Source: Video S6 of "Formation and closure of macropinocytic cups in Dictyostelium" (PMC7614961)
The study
The authors use lattice light-sheet microscopy and 3D image analysis to follow how Dictyostelium amoebae take up droplets of medium by macropinocytosis, and ask how the cups that engulf the fluid are shaped and closed.

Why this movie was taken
It belongs to a series mapping cytoskeletal proteins relative to domains of the signalling lipid PIP3 in the plasma membrane. It shows a live axenic Ax2 cell in simple low-fluorescence medium. Green should be ArpB-GFP (knock-in), a reporter for the Arp2/3 complex, which starts branched actin polymerization; magenta should be mCherry-PH-PkgE, a reporter for PIP3, which marks cup membrane and early macropinosomes (colours inferred from the strain list and a related figure; the file has no caption of its own). Three maximum-intensity projections of the same volume: top left x,y (best resolution), bottom left x,z, top right y,z; bottom right is empty. Printed clock runs 0 to 230 s, 75 frames, about 3.1 s apart. Scale bar length not stated for this movie (5 µm in similar whole-cell figures).

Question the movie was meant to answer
Where is the Arp2/3 complex relative to PIP3 domains, and does this change over time?

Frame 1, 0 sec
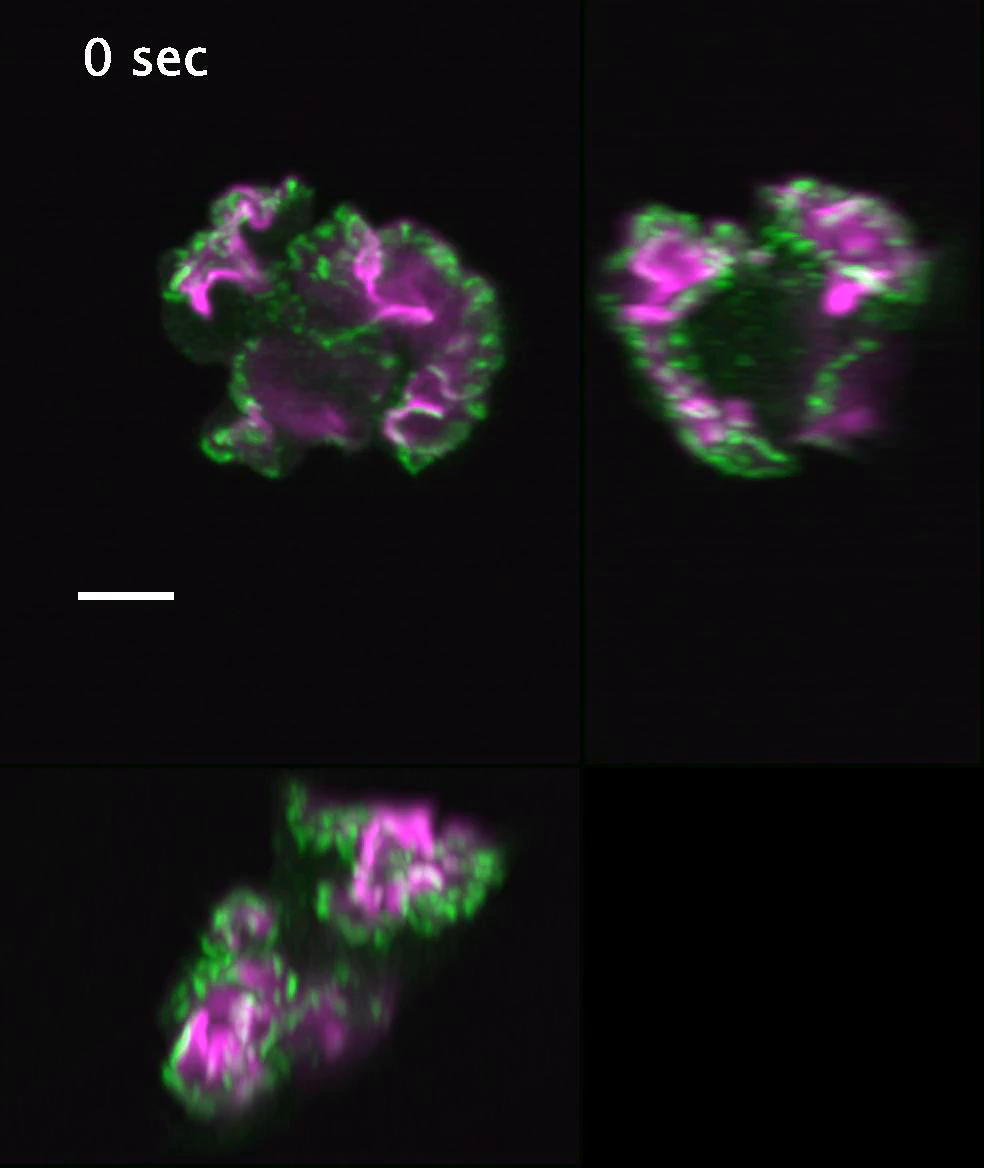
This axenic *Dictyostelium* amoeba feeds by macropinocytosis, raising cups of plasma membrane that close around droplets of medium. From other work, axenic strains lack the RasGAP NF1, so active Ras and PIP3 spread into large patches that become the cup interior. Nucleation-promoting factors such as SCAR/WAVE, concentrated around the patch border, activate the Arp2/3 complex, and the branched actin it nucleates pushes the rim outward as a wall. ArpB-GFP reports where Arp2/3 is recruited, and the PH domain of PkgE reports PIP3. The experiment asks whether Arp2/3 stays at the border of a PIP3 domain or also works inside it, and whether this changes as a cup grows and closes.

The cell is already feeding vigorously, with several separate PIP3 domains on lobes and ruffles over its surface. ArpB is densest as a beaded band along the outer edges of these ruffles, bordering the PIP3 membrane, while the cell body between them holds little. The beading suggests that Arp2/3 is recruited in discrete clusters. ArpB also overlaps PIP3 in places, so some may lie under the cup lining, although projection can superimpose separate layers. The sharp PIP3 lines are probably cup walls or folds seen edge-on; one frame cannot show which cups are opening or closing.

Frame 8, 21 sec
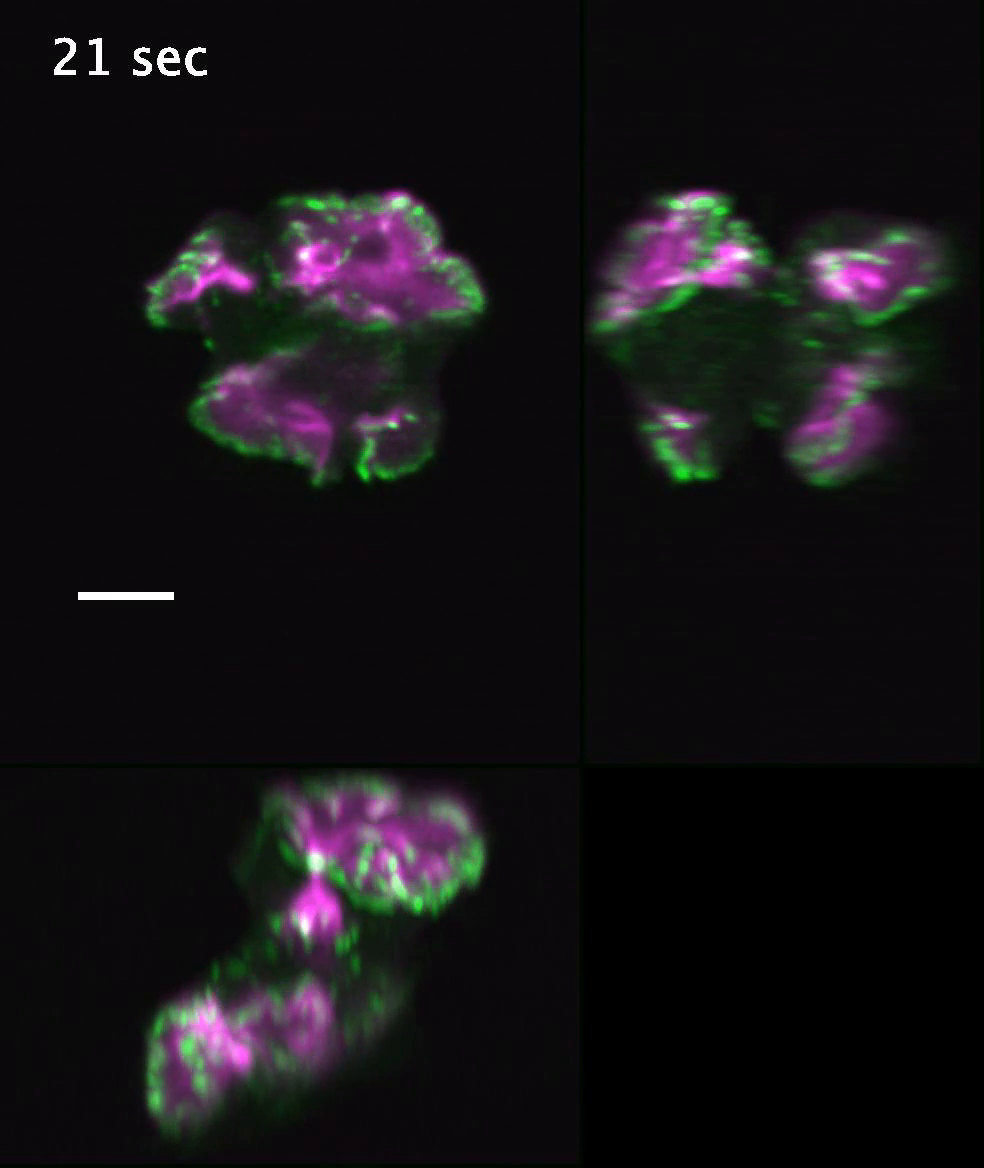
The cell is splitting one long ruffle into separate PIP3 domains, and the large surviving domains keep Arp2/3 at their borders. At the start a continuous PIP3 band edged with ArpB ran along one flank. Between about 6 and 15 s its middle stretch lost both reporters, leaving smooth, bare membrane between a large domain and a smaller lobe. Each surviving piece keeps ArpB along its outer edge. Losing both within seconds suggests that Ras/PIP3 signalling collapsed there and Arp2/3 recruitment stopped with it, although the order cannot be resolved. Retraction or folding of the ruffle may also contribute. In axenic cells, most new cups arise by such splitting (PMC5154761).

Beside the domain on the opposite side, a small ArpB-ringed lobe winds down in a clearer order: its PIP3 is mostly gone by 9 s, while ArpB still outlines it in side view and vanishes only by about 15 s. Arp2/3 can therefore remain for a few seconds on membrane that has lost its PIP3. The opposite domain itself becomes more distinct, with ArpB tracing its free edge.

In side view, a PIP3-rich bulb has appeared beneath the large domain, joined to it by a narrow neck where both signals overlap; from above, a small PIP3 ring lies in about the same place. This could be a narrowing cup or a deep membrane fold, but no sealed vesicle is evident yet.

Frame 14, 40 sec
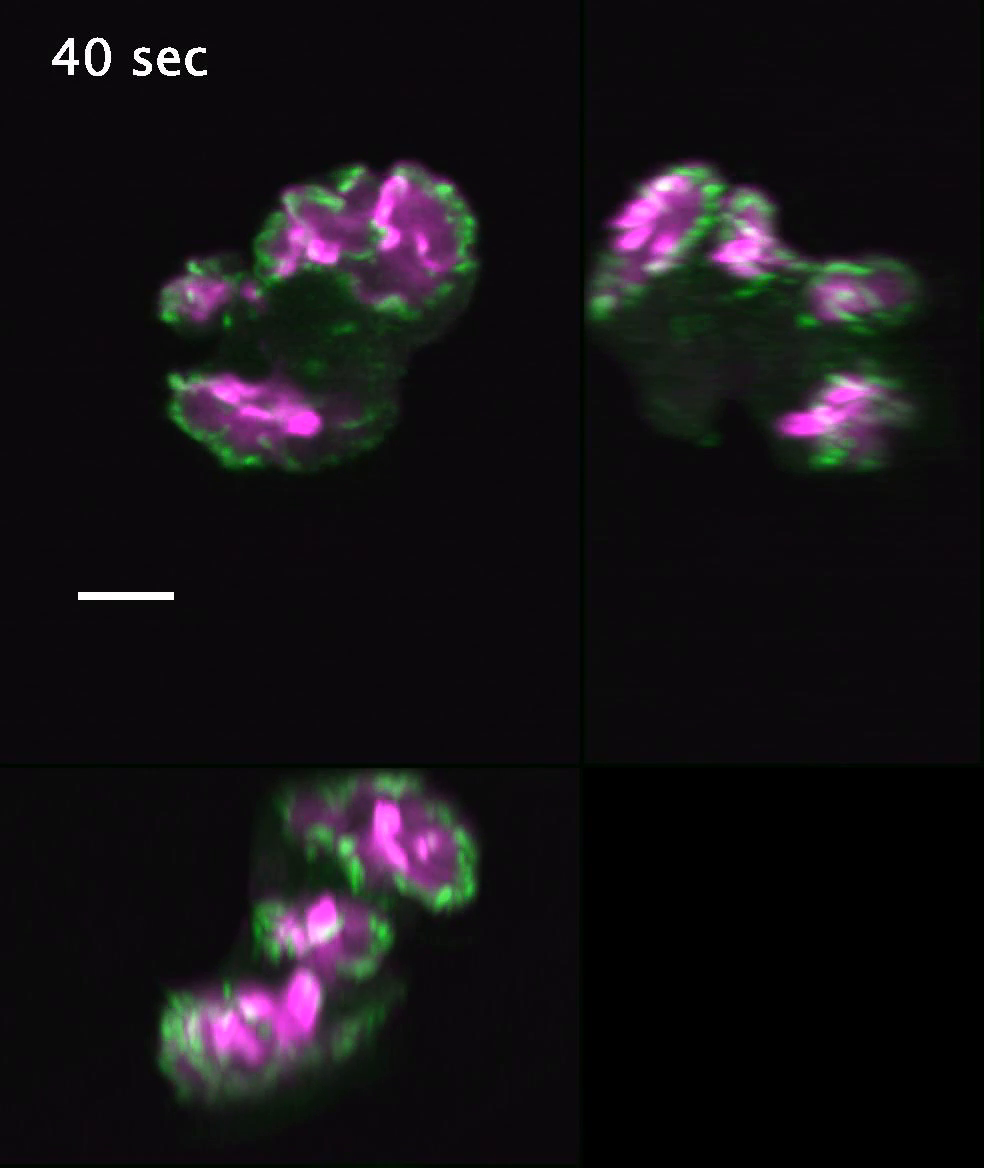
The cell is dismantling one PIP3 domain while reorganising the others, and this time the order is visible. In the small lobe left by the earlier split, PIP3 has largely gone by 28 s, yet ArpB persists as a beaded ring. The ring then fades, and by 40 s only smooth membrane remains. Arp2/3 therefore outlasts PIP3 here by several seconds, probably because existing branched actin or still-active nucleation-promoting factors turn over more slowly than the lipid.

The large domain has divided: an ArpB line sharpens across it as a PIP3-rich fold extends inward from its edge. The neck to the bulb disappears, but the bulb now has its own ArpB border, so it looks more like a separate domain than a vesicle being sealed.

On the opposite side, PIP3 concentrates into a small ring, then a compact spot, continuous in side view with a stalk reaching inward. ArpB stays mainly at the domain's outer edge. This may be a narrowing cup, but closure is unproven.

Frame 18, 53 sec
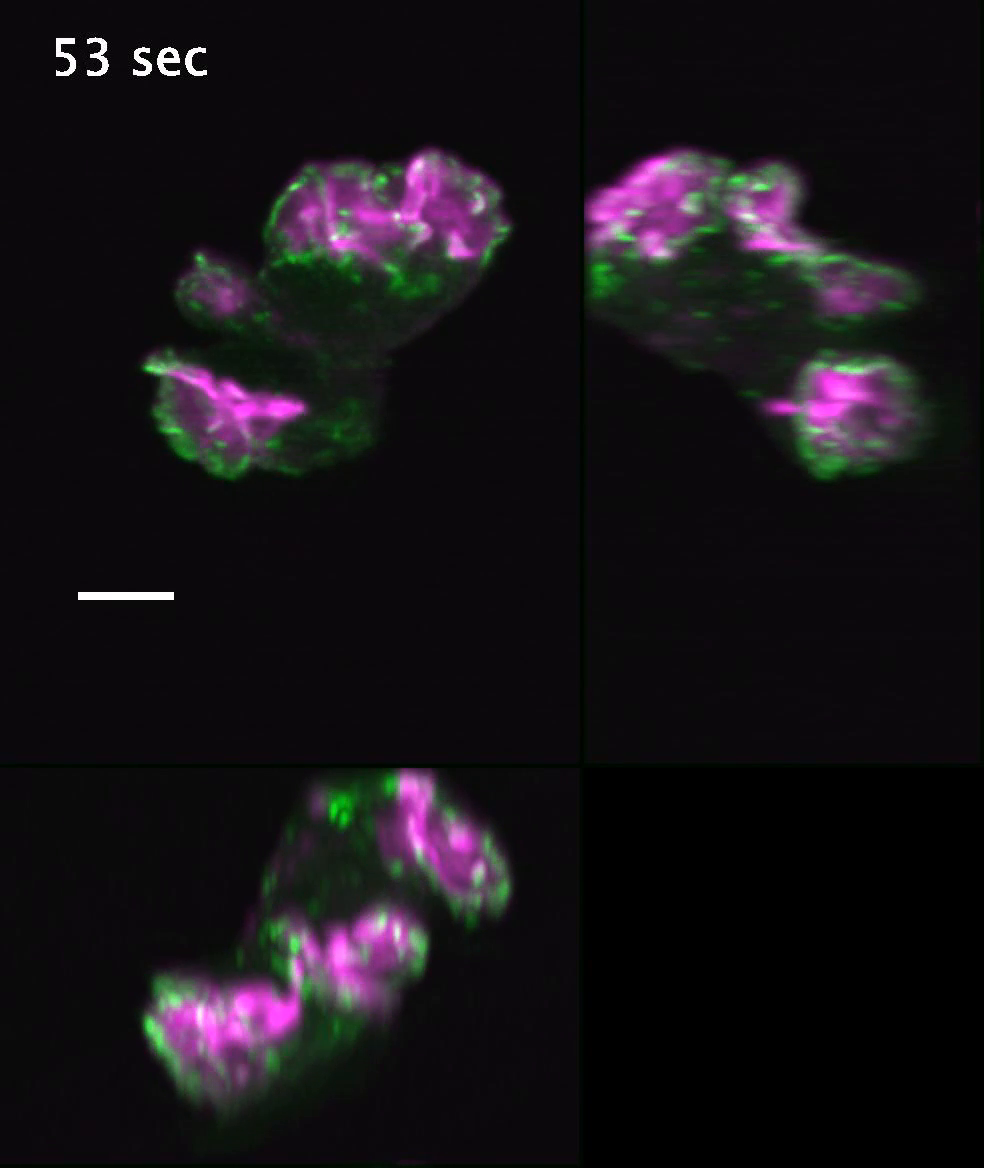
The cell is concentrating its feeding membrane into fewer, more tightly folded PIP3 domains, while Arp2/3 lingers in one place where the lipid is lost. In side view, PIP3 fades from one arm of the large domain between about 43 and 53 s, leaving an ArpB cluster that looks brighter at 53 s. Arp2/3 therefore does not need high local PIP3 to persist, though this domain is reaching the edge of the imaged volume and may be partly cut off. The small lateral lobe dims in both reporters, ArpB somewhat faster than PIP3, so the order of loss is not the same in every fading ruffle.

The middle domain instead gains PIP3: its former ArpB-bordered ring fills in as bright folds, with ArpB beads now overlapping PIP3 as well as edging it.

On the opposite side, the compact PIP3 spot thins between 43 and 46 s into a tapering streak still joined to its domain. No round vesicle separates, so an infolding or collapsing cup now seems likelier than completed closure.

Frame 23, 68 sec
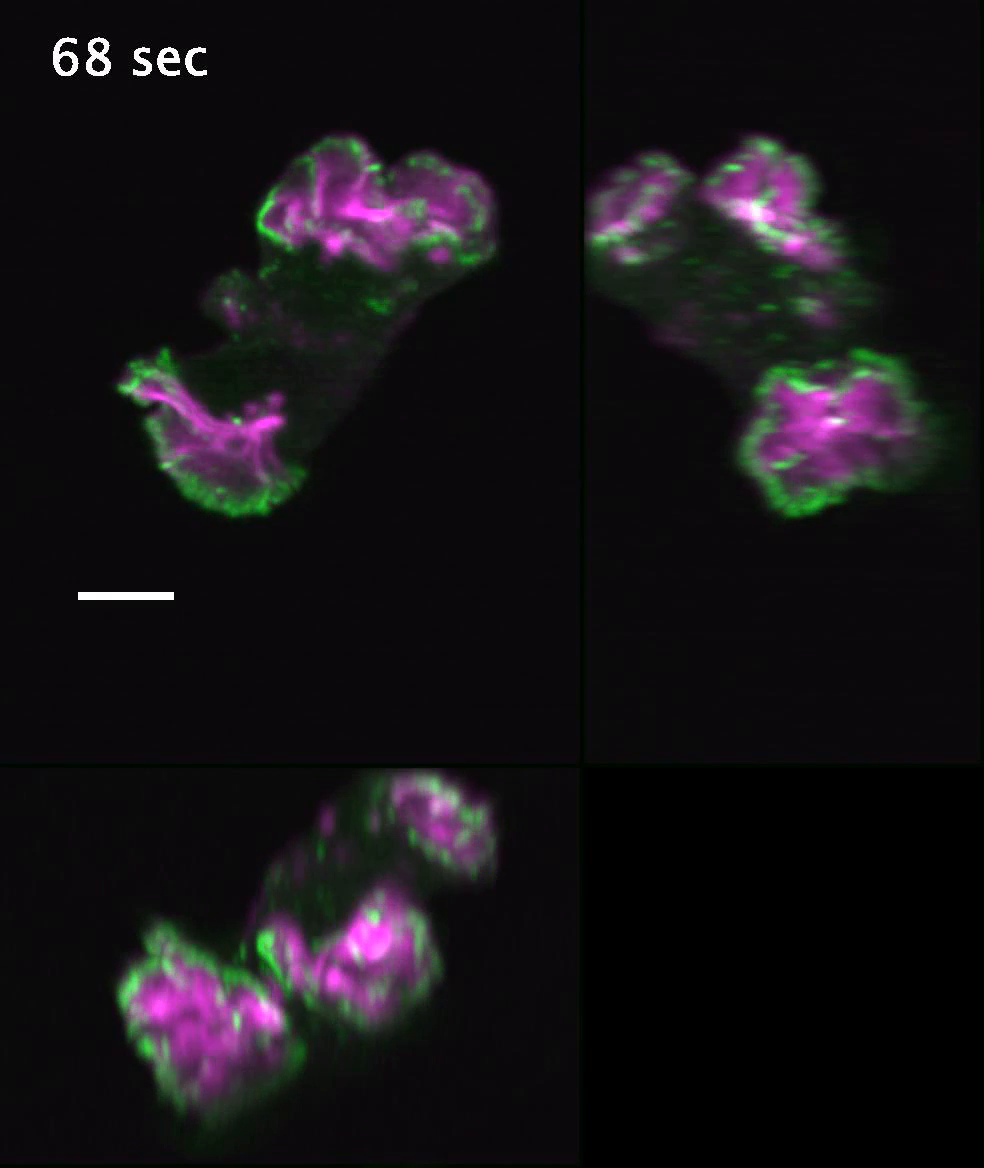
The cell is shifting its feeding effort toward the growing domains and winding down the weaker ones. The domain opposite the main ruffle advances outward and broadens, while ArpB thickens into an almost continuous, scalloped band just outside the PIP3. This fits Arp2/3-driven branching at the border, pushing the rim forward as the PIP3 patch spreads. The neighbouring bulge loses its ArpB and retracts to smooth membrane. The inward PIP3 streak shortens, leaving one or two small PIP3 spots near its tip; these could be fold remnants or tiny vesicles, and closure remains unproven.

The middle domain also enlarges, with ArpB strongly overlapping PIP3 along its inner, body-facing side, which supports Arp2/3 under the cup lining as well as at the rim.

In the domain near the volume's edge, an internal crescent carries both reporters until about 62 s, then loses PIP3 and leaves mainly an ArpB line, so Arp2/3 outlasts the lipid there. The lateral lobe behaves less simply. As its PIP3 fades, its ArpB gathers at 59–65 s into a bright spot within the lobe, then dims, leaving weak traces of both by 68 s. This late clustering could be a last patch of branched actin on the shrinking membrane or the start of a small pocket.

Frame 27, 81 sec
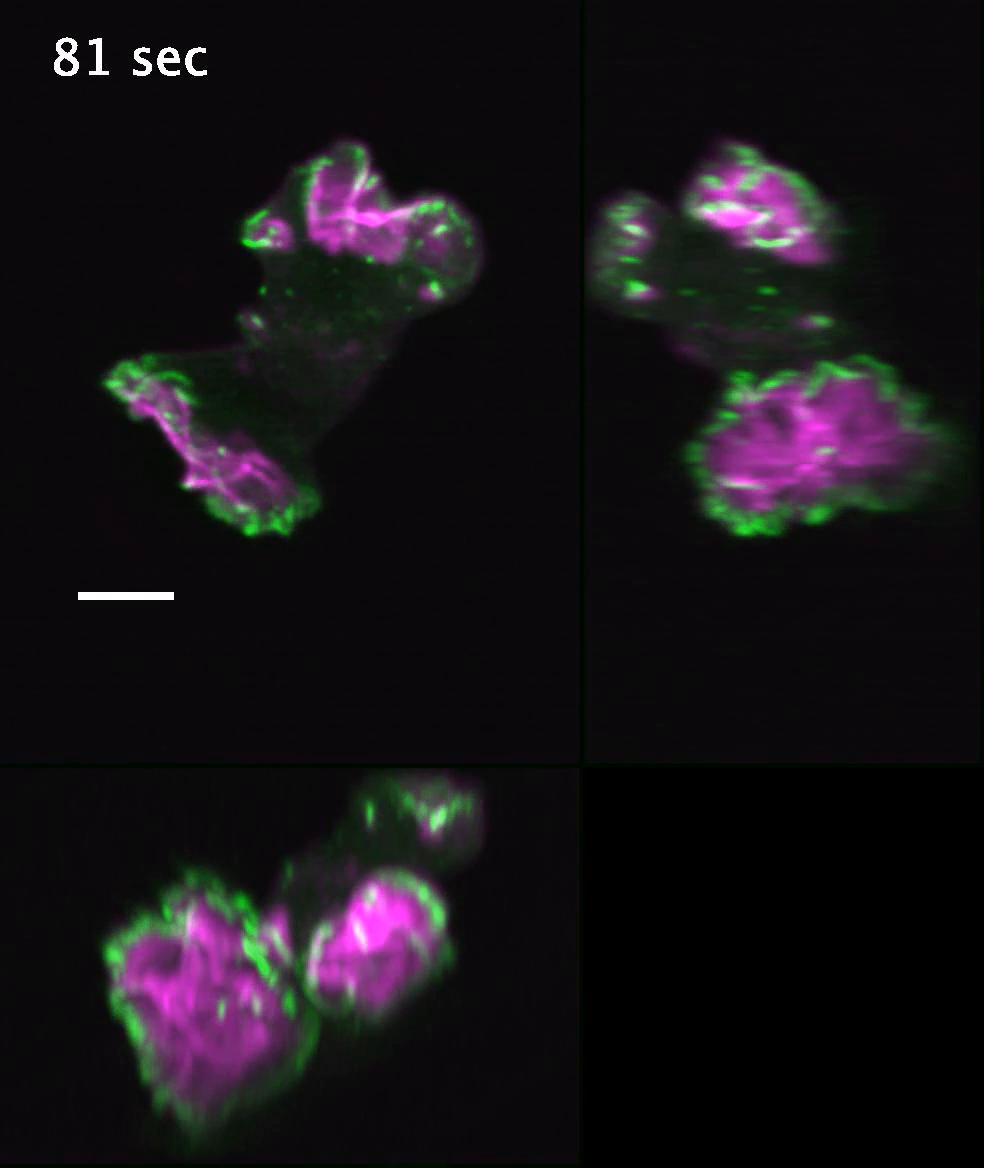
The cell now puts most of its effort into two cups, and Arp2/3 marks the rim of the growing one and the remnants of the failing one. The domain opposite the main ruffle spreads into a broad PIP3 sheet in side view, with a scalloped ArpB band advancing just outside it. ArpB stays sparse inside, apart from a few short streaks, as expected if branching is strongest at the border. Its inward PIP3 streak and tip spots merge back or fade, giving no sign of a sealed macropinosome.

The domain near the volume's edge collapses: PIP3 fades while ArpB breaks from a band into separate beads, and the lobe rounds into a smooth bulge by 81 s. One small PIP3 spot at its base keeps a bright ArpB cap; it may be a fold remnant or a small vesicle.

The middle domain splits, leaving a small ArpB-ringed PIP3 patch beyond bare membrane. The main piece compacts, and ArpB sharpens into lines overlapping PIP3 on its body-facing side, probably along folds or the cup base.

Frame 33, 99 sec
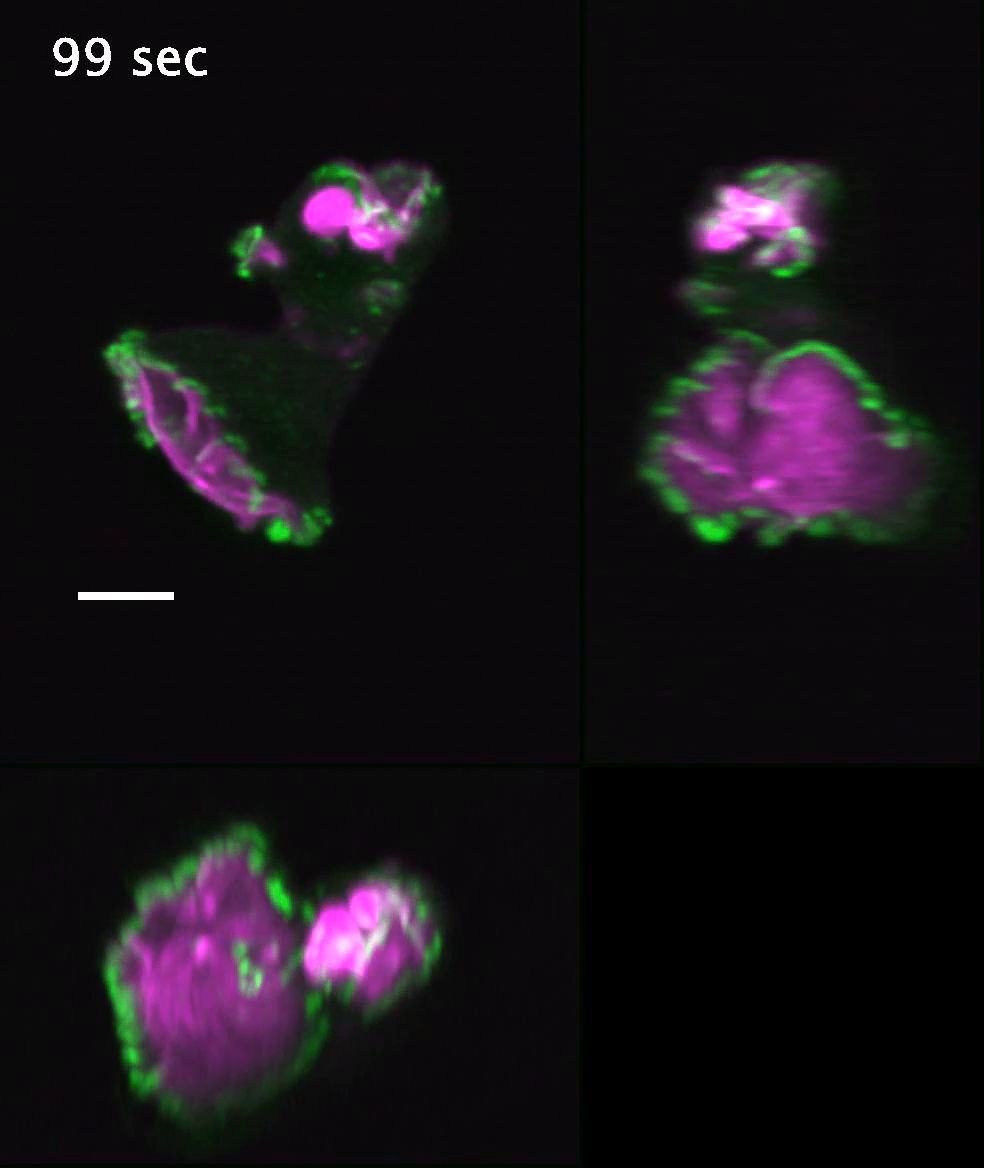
The cell is contracting its middle domain into a tight PIP3-rich pocket, possibly on the way to a macropinosome. From about 93 s open folds draw together into a compact, intensely PIP3-rich body, smooth and round by 99 s, with a smaller one beside it. From above, ArpB is sparse over the large body but persists in an arc beyond it and in neighbouring folds. This fits cup membrane pinching inward as Arp2/3 leaves it, but the two bodies touch through a narrow PIP3 bridge and side views show contact with other PIP3 membrane, so closure is unproven.

The failing lobe retracts into the body, leaving a faint ArpB ring. Two small PIP3 spots, one at its base and one across the cell, lose their ArpB by about 84–90 s and then fade. Arp2/3 therefore does not always outlast PIP3; this reversed order suits small internalised vesicles, but is not proof of them.

The opposite domain opens into a broad concave cup with ArpB along both lips. Its PIP3 sheet has roughly tripled in side-view area since 53 s. A continuous ArpB line curls inward between two PIP3 lobes there, suggesting that the rim is folding or subdividing the cup.

